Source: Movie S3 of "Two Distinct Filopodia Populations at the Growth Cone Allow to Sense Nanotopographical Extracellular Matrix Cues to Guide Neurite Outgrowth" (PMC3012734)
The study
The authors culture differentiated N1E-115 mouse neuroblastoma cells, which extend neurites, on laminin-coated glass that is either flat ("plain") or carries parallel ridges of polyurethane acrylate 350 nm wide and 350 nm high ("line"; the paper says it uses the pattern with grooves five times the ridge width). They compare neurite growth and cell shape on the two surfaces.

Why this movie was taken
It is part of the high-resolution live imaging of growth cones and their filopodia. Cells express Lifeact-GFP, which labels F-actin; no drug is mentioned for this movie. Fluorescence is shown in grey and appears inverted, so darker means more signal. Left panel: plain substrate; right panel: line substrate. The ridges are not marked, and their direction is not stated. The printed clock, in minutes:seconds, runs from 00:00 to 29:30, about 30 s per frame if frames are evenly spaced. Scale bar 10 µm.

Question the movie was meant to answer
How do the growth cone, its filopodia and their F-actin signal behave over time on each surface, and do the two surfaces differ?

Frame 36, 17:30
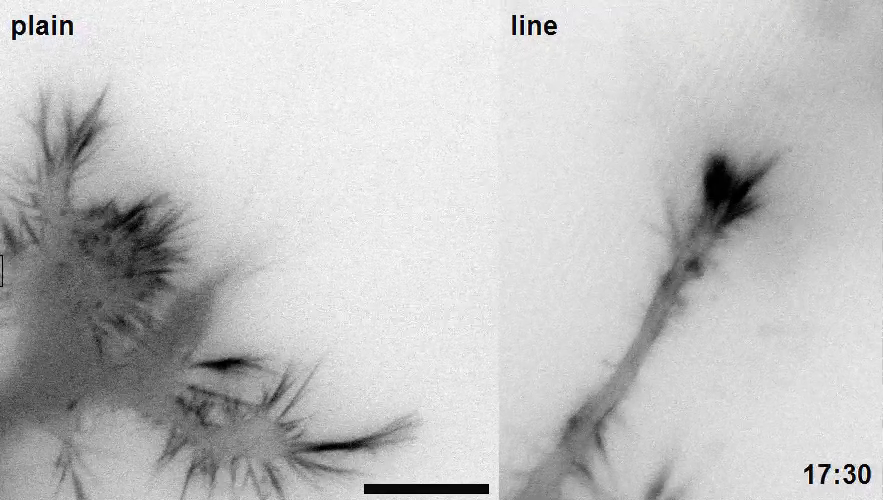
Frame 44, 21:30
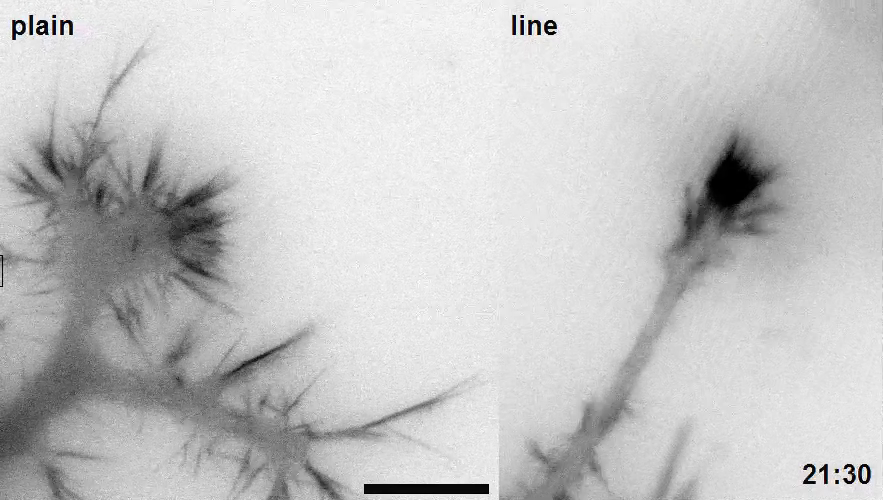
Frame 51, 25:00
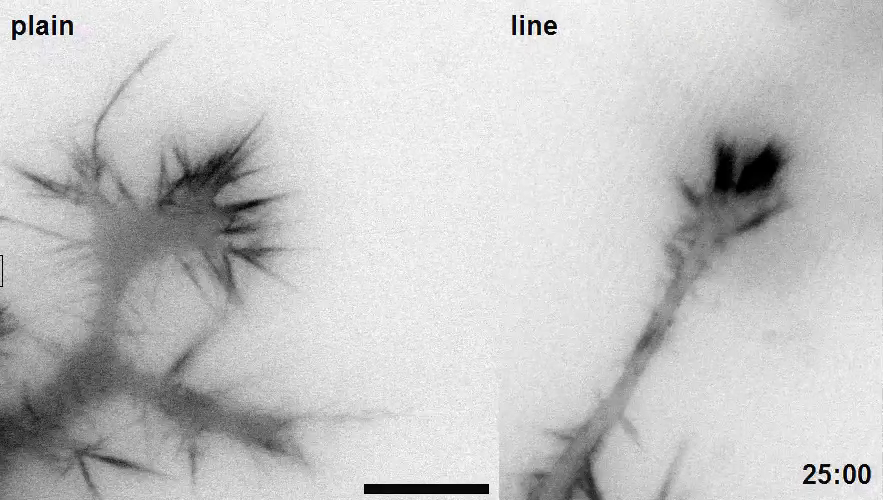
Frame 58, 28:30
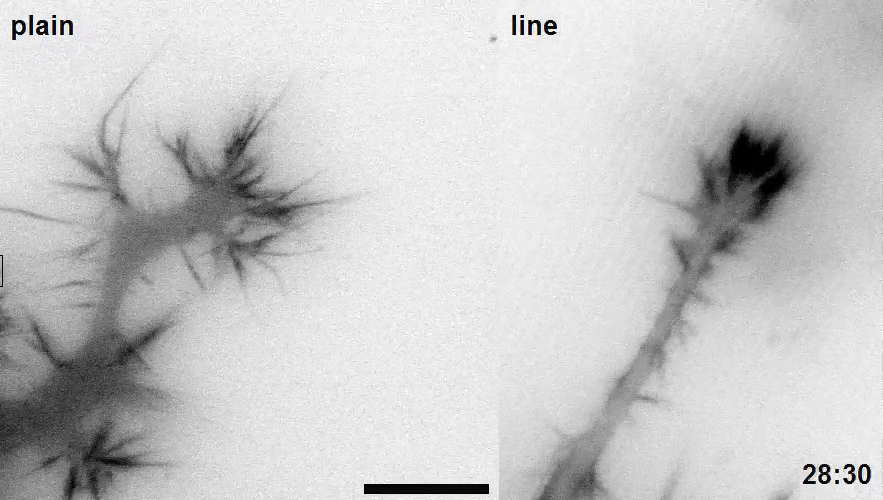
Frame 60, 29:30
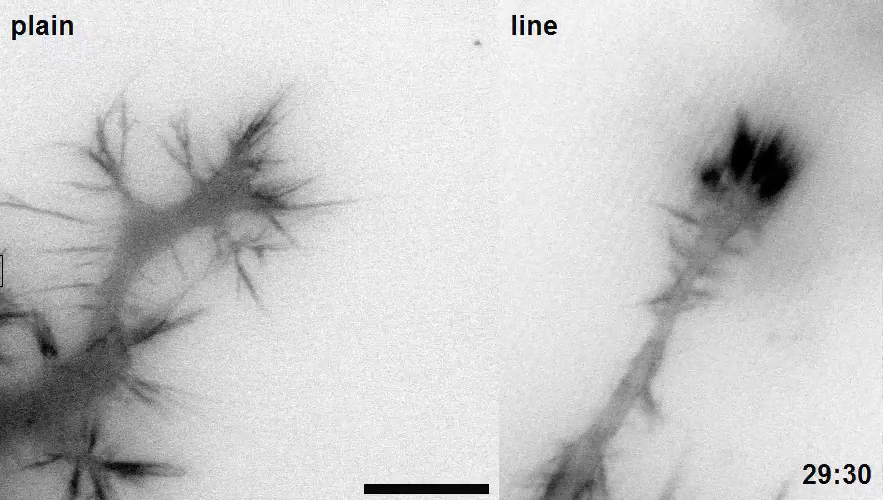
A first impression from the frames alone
Filopodia of two sibling branches appear to meet tip to tip and keep a fine link while one branch collapses. Seen: the filopodium on the lower arm lines up with the tip of an upper-fan filopodium by about 25:00, earlier than the 28:00 given in the notes. Its outer end moves little until about 26:30 while the arm withdraws, and a faint thread still spans the gap at 29:30 after the dense bundle has swung away. Inference: this may be self-contact between branches of one cell, leaving a membrane bridge that could carry tension. Overlap in projection or separate laminin attachment could look the same.

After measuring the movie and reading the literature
Filopodia of two sister branches appear to touch
In one nerve-like cell, a filopodium on a collapsing branch stays within about a micrometre of a succession of filopodia from the cell's other branch, and a fine actin-labelled strand is seen between them at the end, but the movie cannot show whether they are joined or pulling.

What decides the claim cannot be tested here: the movie has one focal view, no membrane marker and no cut. It shows one event in one cell.

On plain laminin the cell ends with two branches, an upper fan and a lower arm that withdraws. The arm's filopodium lies within 1.1 µm of a fan filopodium in 10 of 10 frames from 49 to 58, and at the limit of the measurement in 7 of 10 (images). In frames 59 and 60 the lower 4 µm of a strand between the branches is about twice as deep as any of 300 background segments; its upper part is seen by eye only. The dense bundle swings away from it.

Several measurements go against a stable link. In every frame 14-38% of matched points in the gap lie as close to the fan, so no single meeting stands out from a crowded field. The fit between tip and fan worsens unevenly with time offset, and only 1 of 10 frames fits best with itself. The partner changes three times. The outer end is not anchored: it moves 1.5 µm while its base moves 1.6 µm. In frames 57 and 58 the strand does not exceed the background maximum, and its path from 57 to 60 rests on weak signal in two of four frames.

Is it pulling? The partner bundle turns 35 degrees with the junction over frames 50-55, about 14 degrees/min, while one neighbour holds still. But another fan bundle, touching nothing, turns 16 degrees in frames 55-58, about 11 degrees/min, and the paper calls lateral sweeping normal. Tension and a membrane bridge are untested, as is any role in the collapse, which starts at the arm's tip.

One further cell, in Movie S5 on ridges, shows filopodia and fine curved strands spanning two of its processes. A mid-gap ridge in 124 of 144 frames shows filopodia there, not contact. Movies S1, S2 and S4 do not test it.

Self-contact remains the most likely reading, about 50%, ahead of overlap in projection (30%) and separate attachment or a retraction fibre (17%). The passages found in the source paper, and its Figs 4 and 6, do not mention such contacts. Transient filopodium-to-filopodium contacts between dendrites are known with molecular markers (PMC3788765), and retraction fibres in a related line (PMC3705140). What is left is a possible new instance, of modest interest.

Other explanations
(1) Overlap in projection of independently sweeping filopodia, about 30%. For: dense field, 14-38% of gap points as close, partners change, a free bundle moves at about 11 degrees/min against 14 for B. Against: proximity in 10 of 10 frames; strand in frames 59-60. (2) Separate laminin attachment, or a strand that is a retraction fibre or thin filopodium of one branch, about 17%. For: retraction fibres form when attached filopodia are left by a withdrawing neurite (PMC3705140); the strand's upper part has no null test. Against: the strand appears to move 1.7 µm, though it is weak in 2 of the 4 frames. (3) Artefact or drift, about 3%: whole-image shifts at most about 2 px per frame, no duplicated frames.

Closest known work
Nearest opened: PMC3788765 (passages), time-lapse of cultured rat hippocampal neurons in which dendritic filopodia repeatedly contact each other, mostly for at least 1 h, with beta-catenin and ZO-1 at the contacts, then detach and retract. Same: transient filopodium-to-filopodium contact between processes. Differs: primary dendrites, frames 30 min apart, molecular markers, contact shown; passages read do not settle whether partners were of one cell. Left as new here: only a possible case in N1E-115 at 30 s intervals, with change of partner during collapse and a late strand. PMC3705140 (passages): Lifeact in NG108-15 growth-cone collapse, retraction fibres, merging and folding filopodia; supports rival 2. PMC9068697 (passages): lateral sweeping and bending of filopodia; supports rival 1. Abstract openings only: PMC4548410, PMC2959082, PMC6605669 (self-avoidance), PMC5478281 (tension in axon zippering).

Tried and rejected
Per-frame spatial null: not significant in 10 of 10 frames. Time-offset test: uneven, tips hand-marked, frames not independent. Own-frame distance smallest in 1 of 10 frames. Polar tracking: B co-rotates, but a free bundle moves almost as fast. Automatic straight-line extent of the lower filopodium was unreliable in frames 55 and 58. A small-patch drift estimate gave up to 9 px, not supported by whole-frame registration. S5 mid-gap count does not separate contact from presence. One script failed and was rerun. Literature searches: checks.

